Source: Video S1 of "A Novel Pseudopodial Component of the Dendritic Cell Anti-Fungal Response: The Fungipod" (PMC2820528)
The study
The authors culture immature dendritic cells from human blood monocytes (6 days in IL-4 and GM-CSF), expose them to zymosan (killed yeast cell-wall particles, about 5 µm across), and use live imaging, staining and electron microscopy to examine how the cells respond to particles bound to their surface.

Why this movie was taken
It is part of the basic description of the cell's response to a bound particle. It is a single-panel, label-free DIC time-lapse of an untransfected, immature dendritic cell with zymosan; there is no fluorescence. According to the caption, a red asterisk marks one stably attached zymosan particle and green asterisks mark places of interest to the authors; neither is visible in the first and last frames. The printed clock is the time since that particle attached, from 0.00 to about 46.5 min. Playback is 250 times real time. The white scale bar is 10 µm. The interval between exposures is not stated.

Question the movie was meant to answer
What, if anything, happens at the dendritic cell surface around a zymosan particle after it attaches, when, and where relative to the particle?

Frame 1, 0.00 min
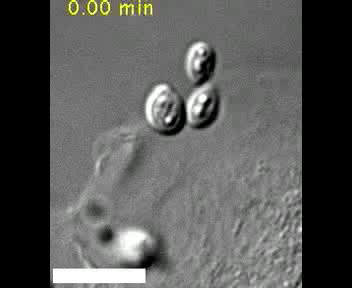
An immature human dendritic cell has spread into a thin sheet of cytoplasm, the lamella, and zymosan particles sit at its margin. The granular, organelle-rich cell body lies deeper in the cell, while the lamella is nearly smooth, as expected where actin excludes most organelles. In other work, such cells recognise the β-glucan and mannan of yeast walls through receptors including Dectin-1 and DC-SIGN. Receptor signalling can then drive actin assembly, pushing membrane around the particle as a phagocytic cup. Immature cells also ruffle and take up fluid without any particle, so the experiment must separate a local response to binding from this background activity.

At time zero, three particles, the largest about 4 by 5.5 µm, cluster at the edge with sharp, complete outlines, and no cup or collar is evident around them. The cell is already active nearby: folded membrane, probably ruffles, lines the margin beside the largest particle and continues along the edge. A bright, blurred body over the lamella farther along is probably another particle or a rounded object out of focus. DIC shows relief and refractive differences, not receptors or actin, so attachment here rests on the caption, and this frame does not identify which particle was marked.

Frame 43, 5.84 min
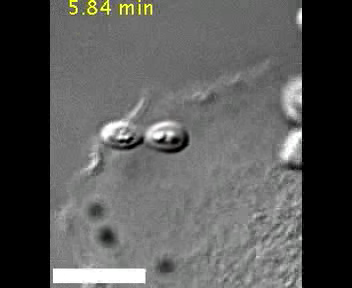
The dendritic cell holds one particle while its margin keeps ruffling. A curved, smooth fold about 5 to 6 µm long and 1 µm thick rises at the margin beside the cluster between 0.17 and 0.33 min. The largest particle lies against its end at 0.50 min but is not enclosed; it comes loose, drifts off along the margin by 1.0 min and is gone soon after, while the fold collapses into a rough ruffle. This speed fits actin-driven ruffling.

The asterisk shows that the stably attached particle is the inner member of the remaining pair. It slides about 3 µm along the margin toward the fold as the fold rises, then moves about 2.4 µm inward over the lamella by 5.84 min, perhaps because its receptors couple to rearward-flowing actin.

A second ruffle reaches the pair by about 2.5 min and lies against the outer partner at 2.84 min; by about 4.2 min the pair has swung about 90° to lie along the margin. The ruffle may have pulled the partner down, though passive tumbling around the bound particle could do the same. By 4.84 min a thin protrusion about 3 µm long, perhaps a ruffle seen edge-on, projects outward beside the partner and persists.

Ruffles also form along the margin several micrometres away, so a response specific to binding is not yet clear. Both particles keep complete outlines, with no evident cup.

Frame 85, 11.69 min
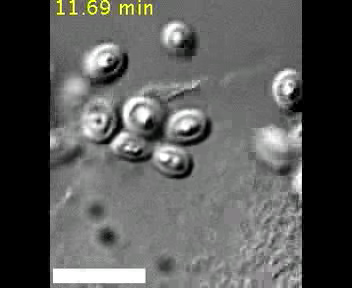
The dendritic cell keeps carrying its marked particle inward while new particles gather at its margin. The marked particle moves about 3 µm toward the cell body at a steady 0.5 µm/min or so. Its partner follows more slowly. Such even, directed movement argues against random drift and fits receptors linked to rearward-flowing actin, although flow is not visible here.

A second pair drifts in, touches the first by about 7.7 min, and is almost stationary from 9.7 min, when another particle has joined. These newcomers are probably tethered by the membrane or their neighbours.

The earlier protrusion is gone by 8.7 min, so it was transient. Margin folds also fade, then a new thin fold rises by 10.7 min just outside the newcomers and broadens within a minute into a ruffle about 6 µm long. Contact with the newcomers may have triggered it, but it lies nearly 8 µm from the marked particle and could be background ruffling. No cup is evident around the marked particle.

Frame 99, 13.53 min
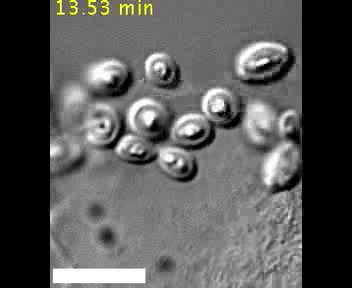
The dendritic cell takes down its newest ruffle within about a minute while the particle cluster stays put. The fold outside the newcomers flattens from 11.9 min to a faint line by 12.4 min and is barely visible by 13.4 min. It leaves no collar around any particle, which fits a transient actin-driven ruffle that subsides without capturing anything, and favours background activity over a cup triggered by contact.

The marked particle advances only about 0.5 µm, and its neighbours shift by a similar amount in the same direction. Its own inward transport has therefore slowed or paused; the shared shift could be lamella movement or stage drift.

Another particle wanders irregularly in, then covers about 3 µm in half a minute and touches the cluster's outer member by 13.4 min. This looks like fluid drift followed by contact, not cell-driven capture, and a larger oval particle farther out still tumbles freely. The marked particle keeps its complete outline, with no fold beside it.

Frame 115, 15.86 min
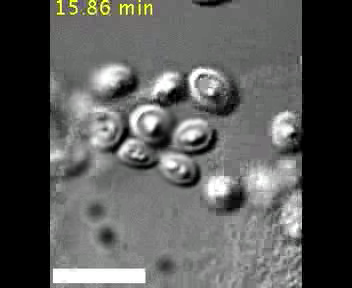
The dendritic cell keeps hold of its particle cluster while contact alone fails to retain a visitor. That visitor touches the outer member for about two minutes and slides around it, then breaks away just after 15.4 min. What is probably the same particle moves on, increasingly blurred, and is about 6 µm farther over the lamella by 15.9 min. Blurred particles nearby travel the same way, so fluid probably carried it. The large oval also touches the visitor, separates and drifts on. That the cluster stays put amid this traffic strengthens the case for tethering.

The marked particle and its cluster neighbours move inward together by about 0.5 to 0.8 µm. The lamella's margin does not follow them, so stage drift is unlikely; the cell surface is probably carrying the whole cluster, more slowly than it first carried the marked particle alone. The marked particle keeps its complete outline, with no evident cup.

From about 14.9 min, thin folds appear briefly among the particles at the far side of the cluster. They may be small ruffles, although image compression makes them uncertain; at 10 to 12 µm from the marked particle, they do not show a local response to it.

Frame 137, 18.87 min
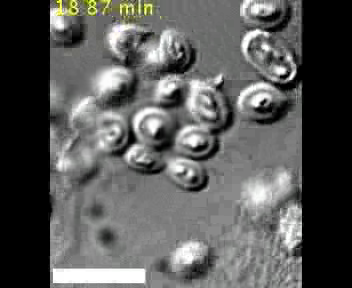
The dendritic cell probably raises a fresh membrane fold against a newly arrived particle at the outer side of the cluster. A large oval particle turns and settles against its neighbours by about 16.7 min. Between 17.9 and 18.4 min, a bright fold suddenly covers its outer end and extends a finger about 2 µm long, which is shorter by 18.9 min. This speed fits an actin-driven ruffle. Contact may have triggered it, but it covers only part of the particle and lies 9 to 11 µm from the marked one, so it is neither a complete cup nor a response beside that particle.

Thin folds also rise along the far side of the cluster, showing that ruffling continues elsewhere. The marked particle keeps its complete outline and shifts inward by about 0.9 µm, its neighbours by roughly 0.5 to 1 µm, so independent transport still has not resumed. A passing particle brushes it near 18.4 min, then drifts on, again showing that contact alone does not ensure capture.

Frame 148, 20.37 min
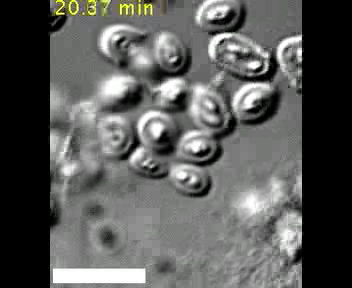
The dendritic cell keeps a thin membrane process active at the cluster's outer edge, and it probably touches a second particle. The finger on the large oval shrinks and fades through about 19.4 min, while an elongated, two-lobed particle drifts about 3 µm closer. By 20.0 min a finger of similar site and direction reaches this particle's near end, and by 20.4 min it is a stouter process about 2 µm long. The particle moved close before the process clearly lengthened, so contact may have stimulated actin-driven extension, but a chance encounter with an already active ruffle is equally possible. Contact in projection does not prove adhesion.

Along the far side of the cluster, a thin fold brightens into a line about 10 µm long by 20.4 min, so ruffling continues there too. The marked particle, more than 10 µm from both, still shows no cup. It and its neighbours move inward together by about 0.6 to 0.7 µm, at 0.4 to 0.5 µm/min, almost the pace at which the marked particle first travelled. The cell therefore appears to carry the cluster as one, as a sheet-like rearward flow of the lamella surface would.

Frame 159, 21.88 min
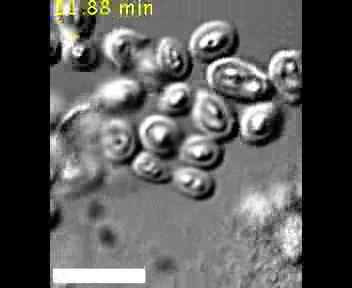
The dendritic cell withdraws its outer finger without visibly enclosing anything. The process is already a fainter, shorter stub by 20.7 min and is gone by 21.4 min. Meanwhile the two-lobed particle moves about 2.5 µm toward the cluster. Retraction could have pulled it, but three nearby particles move roughly 2 to 3 µm in the same general direction, so fluid flow or shared movement is more likely. The large oval is left with a tapered outer end, which may be residual membrane or a slight tilt of the particle.

On the far side of the cluster, the long fold breaks up and fades by about 21.0 min, then a curved ruffle about 4 µm long rises by 21.7 min and persists. Actin assembly probably keeps renewing folds at this active margin. The arc lies about 14 µm from the marked particle and does not wrap a clearly defined particle. The marked particle itself shifts only about 0.5 µm with its neighbours and still shows no cup.

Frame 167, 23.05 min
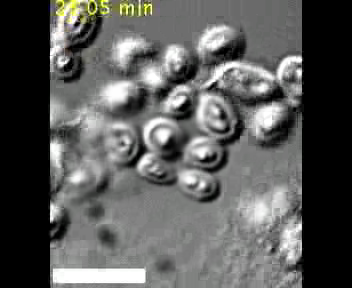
The dendritic cell probably raises another membrane fold at the site where the earlier finger withdrew, now against the two-lobed particle. At 22.55 min this particle's inner end is still rounded with at most a faint line beside it. By 22.88 min a thin process about 2.5 µm long slants from that end down toward the tapered tip of the large oval, and it persists at 23.05 min. So fast an appearance fits actin-driven extension, and the recurrence suggests a locally active patch of membrane. The particle had stayed close for about a minute beforehand, so contact may have triggered it, but renewed background ruffling is equally possible. The fold borders only part of the particle, so it is not a complete cup.

On the far side of the cluster, the curved ruffle straightens by about 22.0 min, then breaks up and fades by 23.05 min. The marked particle, about 11 µm from the new process, shifts roughly 0.5 µm with its neighbours and still shows no cup.

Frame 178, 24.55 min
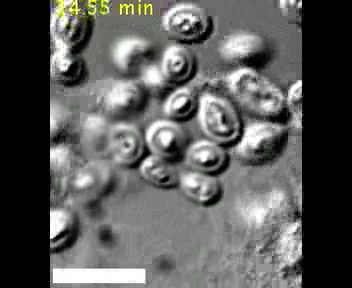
The dendritic cell extends its outer process along the two-lobed particle, then takes it down within about 20 seconds, leaving the particle unenclosed. The process grows from roughly 3 µm at 23.05 min to about 4 µm by 23.9 min, spanning the gap from the particle's inner end to the tip of the large oval. Meanwhile the particle swings about 25–30° and moves up to 2 µm away. That the process stays joined to it suggests adhesion, so the stretch could be actin-driven growth, passive tethering or both.

By 24.2 min the process looks rougher and wider. By 24.55 min it has gone, replaced by a low, granular patch between the particles, which fits a ruffle collapsing onto the lamella. Loss of adhesion could look the same. The particle was not drawn inward, so this was not successful capture.

The marked particle again shifts about 0.5 µm with its neighbours, but it now changes. A small pale spot appears at its cell-body-facing end between 23.8 and 24.2 min and persists. This may be the first membrane rising against the particle; a slight tilt could do the same, and no cup is evident.

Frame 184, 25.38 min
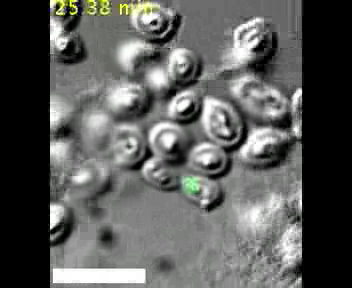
The dendritic cell begins another ruffle at its outer margin, while the authors' green asterisk, present from 24.88 min, first directs attention to the marked particle itself. It lies on the particle's margin-facing end, beside a neighbour, and hides any small fold there. At the cell-body-facing end, the pale spot that appeared near 24 min has persisted and sharpens into a bright point by 25.38 min, as that edge of the particle turns angular. Persistence for more than a minute favours membrane starting to rise over a compression flicker, but a slight tilt could produce the same change, so no cup is yet established. The particle again shifts about 0.4 µm with its neighbours.

Farther out, the granular patch left by the collapsed process fades by about 25.05 min, consistent with the ruffle flattening into the lamella. A new thin fold appears by 25.22 min beside an out-of-focus particle and reaches about 4 µm by 25.38 min, probably by actin assembly. It rises before an incoming particle overlaps that site, so the newcomer's contact did not trigger it. At about 13 µm from the marked particle, it again fits background ruffling.

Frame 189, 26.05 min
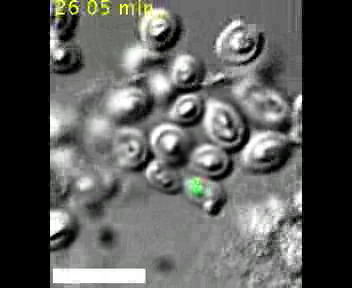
The dendritic cell may now be raising its first membrane protrusion directly against the marked particle, at the end facing the cell body. The tiny bright point seen there at 25.38 min becomes a distinct, shadowed knob roughly 1 µm across by about 25.7 min and persists at 26.05 min. Its persistence as the particle shifts about 0.5 µm with its neighbours makes compression less likely than before. Local actin assembly could be pushing up a small fold here, but a tilted particle showing a bud-like lobe remains possible. The knob occupies one end only, so it is not a complete cup, and the asterisk hides the opposite end.

At the outer margin, the thin fold sharpens and lengthens to about 5 µm by 25.7 min, then contracts to a thicker, bright-ended process about 3 µm long. The newcomer drifts past without being held. This transient ruffle, about 12 µm from the marked particle, shows that background activity continues alongside any local response.

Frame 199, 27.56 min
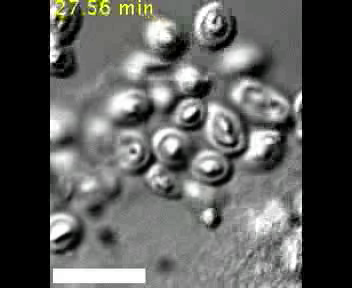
The dendritic cell now shows a distinct, growing body at the cell-body-facing end of the marked particle, which strengthens the case for a local membrane response. The knob enlarges to nearly 2 µm and projects more clearly over the lamella. It moves about 1.2 µm inward while the neighbours shift about 0.7 µm, so it has advanced slightly relative to them.

From 26.72 min, with the asterisk gone, the marked particle has lost its sharp outline, leaving a bright blur at its margin-facing end and a faint bridge toward the knob. Adjacent particles stay sharp, so a whole-field focus shift is unlikely. Actin-driven membrane may be lifting or tilting the particle out of focus, or covering part of it; a two-lobed particle tipping passively could look similar. No symmetrical cup is evident.

The thin outer process breaks up by about 26.4 min and is gone by 26.72 min, another short-lived ruffle. The knob has outlasted it, having persisted for nearly two minutes.

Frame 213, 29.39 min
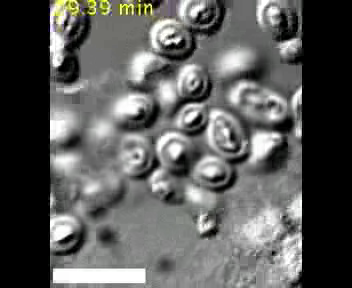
The dendritic cell is probably remodelling an active membrane protrusion beside the marked particle. The smooth, rounded knob at the cell-body-facing end becomes irregular from 27.72 min, narrows by about 28.7 min, then broadens into a rough, angular body about 2 µm across. Repeated reshaping within tens of seconds, in one place, fits actin-driven ruffling and makes a rigid yeast lobe less likely, though wobbling in and out of focus could contribute. The knob has lasted nearly four minutes, longer than most of the outer ruffles. It moves inward with the neighbours by about 0.6 µm but shifts sideways relative to them by a similar amount, so not all its motion is shared drift. The marked particle remains a blur, and no membrane visibly surrounds it; the response still looks one-sided.

At the cluster's outer side, two particles come into focus by about 28.2–28.7 min while their neighbours stay sharp. They probably settled or tilted passively; no clear fold encloses either.

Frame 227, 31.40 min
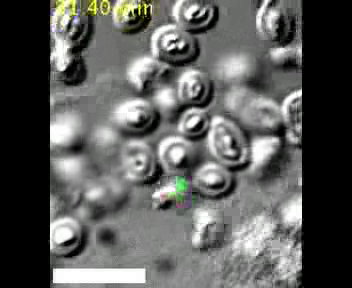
The dendritic cell probably shrinks its protrusion beside the marked particle, then unfolds it again. The rough knob becomes compact by 30.06 min and is a narrow slanting spike by about 31 min. Within the next 20 seconds it opens into a broad, angular fold, and by 31.40 min fold and particle together form an irregular body roughly 3.5 by 4.5 µm. The particle's blur is still its outer part, so membrane has probably spread against the particle without visibly enclosing it; blocky compression at this moment hides the exact boundary.

From 30.06 min, the authors' green asterisk picks out a second site, about 4 µm from the marked particle: its partner since the start, the other member of the original pair. The partner changes from a granular oval to a brighter, elongated body with a sharp bright end toward the cell body, unlike the steady outlines of particles farther out, so it may be gaining a protrusion of its own. The asterisk hides part of it.

A thin fold about 18 µm away lengthens by 30.06 min and is gone by 31.2 min, so background ruffling continues. Most neighbours shift inward together by about 0.5 to 0.8 µm.

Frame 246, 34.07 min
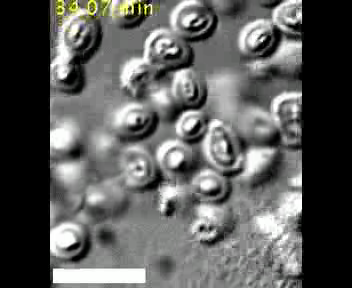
The dendritic cell is probably cycling membrane folds on and off at the cell-body-facing end of the marked particle. The broad fold curls into a loop about 2 µm across by 31.73 min, becomes a narrow finger by 32.23 min and a curved fold by 32.73 min. From 33.23 min it broadens into a rough, pitted rim about 3 µm wide. Such rapid remodelling fits actin-driven ruffling, although rocking of the particle could contribute. The particle's blur stays distinct beside these folds, so the rim remains one-sided, without a visible cup.

The partner repeats the marked particle's change. It passes from an arch to a spike, and by 33.4 min its sharp outline has gone, leaving a bright blur with an in-focus, short, irregular body at the cell-body-facing end. Neighbours a few micrometres away stay sharp, so focus did not shift as a whole. Two adjacent particles going through the same sequence makes chance tipping less likely; protrusions growing beneath or beside each particle and lifting it are a simpler explanation.

About 15 µm away, an outer particle's edge turns ragged by 33.23 min, so membrane activity is probably not confined to these two sites.

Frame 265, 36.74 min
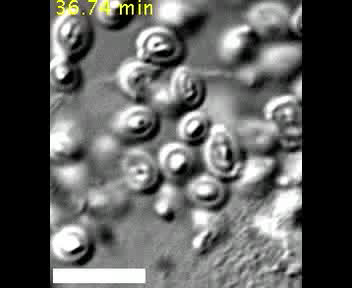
The dendritic cell probably keeps remodelling membrane at the cell-body-facing end of the marked particle without closing over it. The pitted rim narrows to a finger by 34.4 min, curls back into a loop by 34.9 min, then becomes a rough ridge about 2.5–3 µm long by 36.74 min. The particle's blur remains visible beside it, so the response is still one-sided. Its persistence here for about eleven minutes suggests repeated local actin assembly rather than a chance ruffle, although rocking of the particle could contribute.

The second site loses its irregular spikes and becomes a smooth, rounded knob; a subsiding ruffle or a tilted particle could both explain this. The distant ragged particle edge also smooths into an arc.

About 18 µm from the marked particle, a small fold appears by 34.9 min, reaches roughly 2.5 µm by 36.24 min and is gone by 36.74 min, so brief background ruffling continues. Nearby cluster particles keep steady outlines and shift inward only about 0.5 µm.

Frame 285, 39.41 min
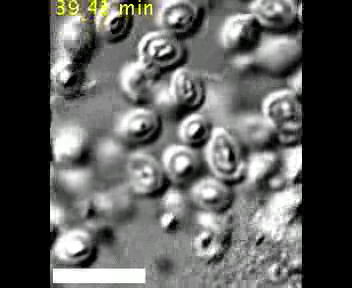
The dendritic cell is probably curling its membrane fold into a ring-like ruffle at the cell-body-facing end of the marked particle. The rough ridge becomes a small irregular loop by about 38.1 min, then a more rounded rim with a dark centre by 38.4 min. This form lasts about a minute and gains a rough outer border by 39.41 min, when the structure spans roughly 3.5 µm. Actin assembly could be raising a curved rim around a depression, but a tilted particle or its refractive centre could look similar. The particle's blur still lies beside the rim, so the rim does not visibly enclose it.

At the second site, the smooth knob becomes angular again, which favours renewed ruffling over a fully subsided fold. Both sites shift inward, the partner by about 1 µm and most other particles by 0.2 to 0.7 µm.

About 16 µm away, a thin line that runs outward past the cluster fades. It lies where the lamella's edge lay near 10 min, so it is probably a low fold of the margin. The edge has therefore hardly moved, while the particles beside it have been carried about 7 µm inward.

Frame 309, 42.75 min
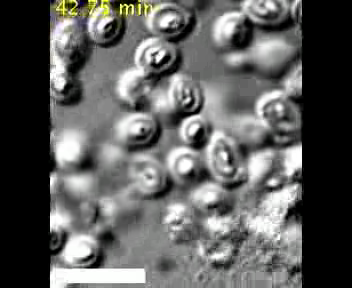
The dendritic cell probably expands the membrane ruffles at both active sites near its cell body, the strongest local remodelling so far. Beside the marked particle, the small dark-centred rim roughens by 40.58 min, opens into a wider loop by 41.08 min and becomes an irregular, folded ring about 4 µm across from 41.75 min. Actin assembly pushing the rim outward would explain this better than a rocking particle. The particle's blur also turns rough and shifts about 1.3 µm inward while most neighbours move 0.5 µm or less, so it may be drawn toward the cell body. Its changing shape makes that uncertain, and closure over it is still not shown.

The second site's angular knob becomes a bumpy body about 4 µm long that merges with the adjacent blur. Granular cytoplasm now abuts the marked site, and the neighbour just outside it loses its sharp outline, perhaps because membrane activity is spreading.

About 18 µm away, a particle's edge turns ragged by 40.08 min and smooths by 42.25 min, so distant activity stays transient.

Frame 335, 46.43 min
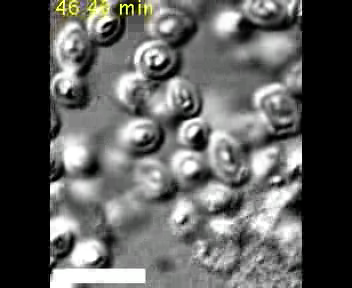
The dendritic cell probably keeps cycling its ruffle beside the marked particle, then lets it settle into the granular cytoplasm as the recording ends. The folded ring closes into a dark-centred rim about 4 µm across by 44.08 min and holds this form at 44.59 min. It flattens into a rough patch by 45.09 min, rises again as an irregular loop by 45.93 min, and ends as a low, granular lobe continuous with the cell body. Actin assembly and disassembly could drive this cycle, while organelles or advancing cell body may add the granularity. The particle's bright blur persists beside the lobe, so closure is still not shown and the earlier inward draw does not visibly continue.

The second site curls into a loop, roughens, then becomes a smoother, compact body, consistent with a subsiding ruffle. A third particle, the neighbour just outside the marked one, loses its concentric rings by about 43.5 min and becomes a rough, bright body beside granular cytoplasm, while particles farther out stay sharp. It may be starting the same response, or be overlapped by the advancing cell body. Most neighbours shift about 0.6–0.8 µm or less together.

Overall, the strongest local response began about 24 min after attachment, on the particle's cell-body side, and was dynamic and one-sided. DIC alone cannot establish uptake or actin's role.

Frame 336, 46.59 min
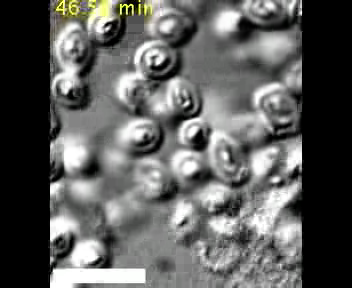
The dendritic cell shows no clear change over these last ten seconds or so. Beside the marked particle, the low granular lobe stays continuous with the cell body and no new ring or finger rises from it. The particle's bright blur remains next to the lobe. Slight differences in the lobe's edge and the blur's texture are no larger than image compression could produce. The second site stays compact, and the surrounding particles hold their places and outlines.

Earlier reshaping of the ruffle took roughly 20 seconds to a minute, so this interval is too short to tell whether the ruffle has finally subsided or is only between cycles. The recording therefore ends with the particle still held beside a remodelled patch of cell surface. Closure over it is not shown, and DIC cannot tell whether any of it is already covered by membrane.

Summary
An immature dendritic cell holds zymosan on its thin lamella and slowly carries it toward the organelle-rich cell body. In other work, Dectin-1, the mannose receptor and DC-SIGN recognise yeast-wall sugars, and actin assembly drives particle uptake (PMC2702671); neither receptors nor actin are visible here. The marked particle moved inward at about 0.5 µm/min between 6 and 12 min, then at 0.3–0.5 µm/min together with a cluster of later arrivals, covering about 7.5 µm between 6 and 25 min. The lamella's edge kept its place, so this was transport rather than stage drift. Some visitors touched the cluster and left. Until about 24 min, ruffles rose and fell within a minute or two at the margin and outer cluster, with none enclosing the marked particle. A pale spot then appeared on its cell-body-facing end near 24 min and became a knob by 25.7 min. By 26.7 min the particle had blurred while its neighbours stayed sharp, probably because it was lifted or tilted. The knob was reshaped into spikes, loops and rims, reaching a folded ring about 4 µm across near 42 min. The particle's original partner, about 4 µm away, followed the same course: protrusion from about 30 min, loss of its sharp outline by 33.4 min. A third neighbour lost its outline by about 43.5 min. By 46.4 min the marked ruffle was a low, granular lobe, and closure was never shown.

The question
The movie answers partly. It supports a delayed, local and one-sided membrane response: no evident protrusion at the marked particle from 0 to nearly 24 min (0.00 and 18.87 min), an ambiguous spot from about 24 min that brightens by 25.38 min, a distinct knob by 26.05 min, and repeated remodelling through 27.56, 34.07 and 42.75 min. The response sits on the particle's cell-body side and recurs there for about 20 minutes, unlike the brief ruffles 10–18 µm away. Its repetition at the partner makes chance less likely. The green asterisk hides the opposite end at first, and particle tilting complicates the reading. DIC shows neither actin nor receptors, so cause and uptake stay unproven, and this is one cell. The final frame (46.59 min) leaves the outcome open.

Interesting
1. The two asterisked sites are the original pair: the particles held longest, and also those nearest the cell body. A third inner neighbour, which arrived later, changed last, while most outer particles kept steady outlines. Either time since binding or proximity to the cell body may permit the response. Confidence is moderate that the order is real, low on which factor matters. Placing particles by optical tweezers at different distances and times would separate them.

2. Inward movement began well before the local ruffling and carried the whole cluster past a margin that stayed put. Receptors may couple particles to rearward actin flow, making transport and ruffling separate steps. Confidence is moderate. Tracking particles against Lifeact speckles and substrate beads, with and without myosin II inhibition, would test this.

3. The ruffle cycled for about 20 minutes without visible closure, and both particles left focus as their protrusions grew. The protrusion may lift and hold a particle rather than engulf it at once. Another movie of the study (Video S6) shows particles at the ends of long, tubular protrusions, and its caption reports that one is finally phagocytosed. Whether the short folds here would become such tubes is not shown. Confidence is low. Single isolated particles, imaged in 3D with a membrane dye and an outside-only particle label, would show whether the particle rises and whether coverage becomes complete.

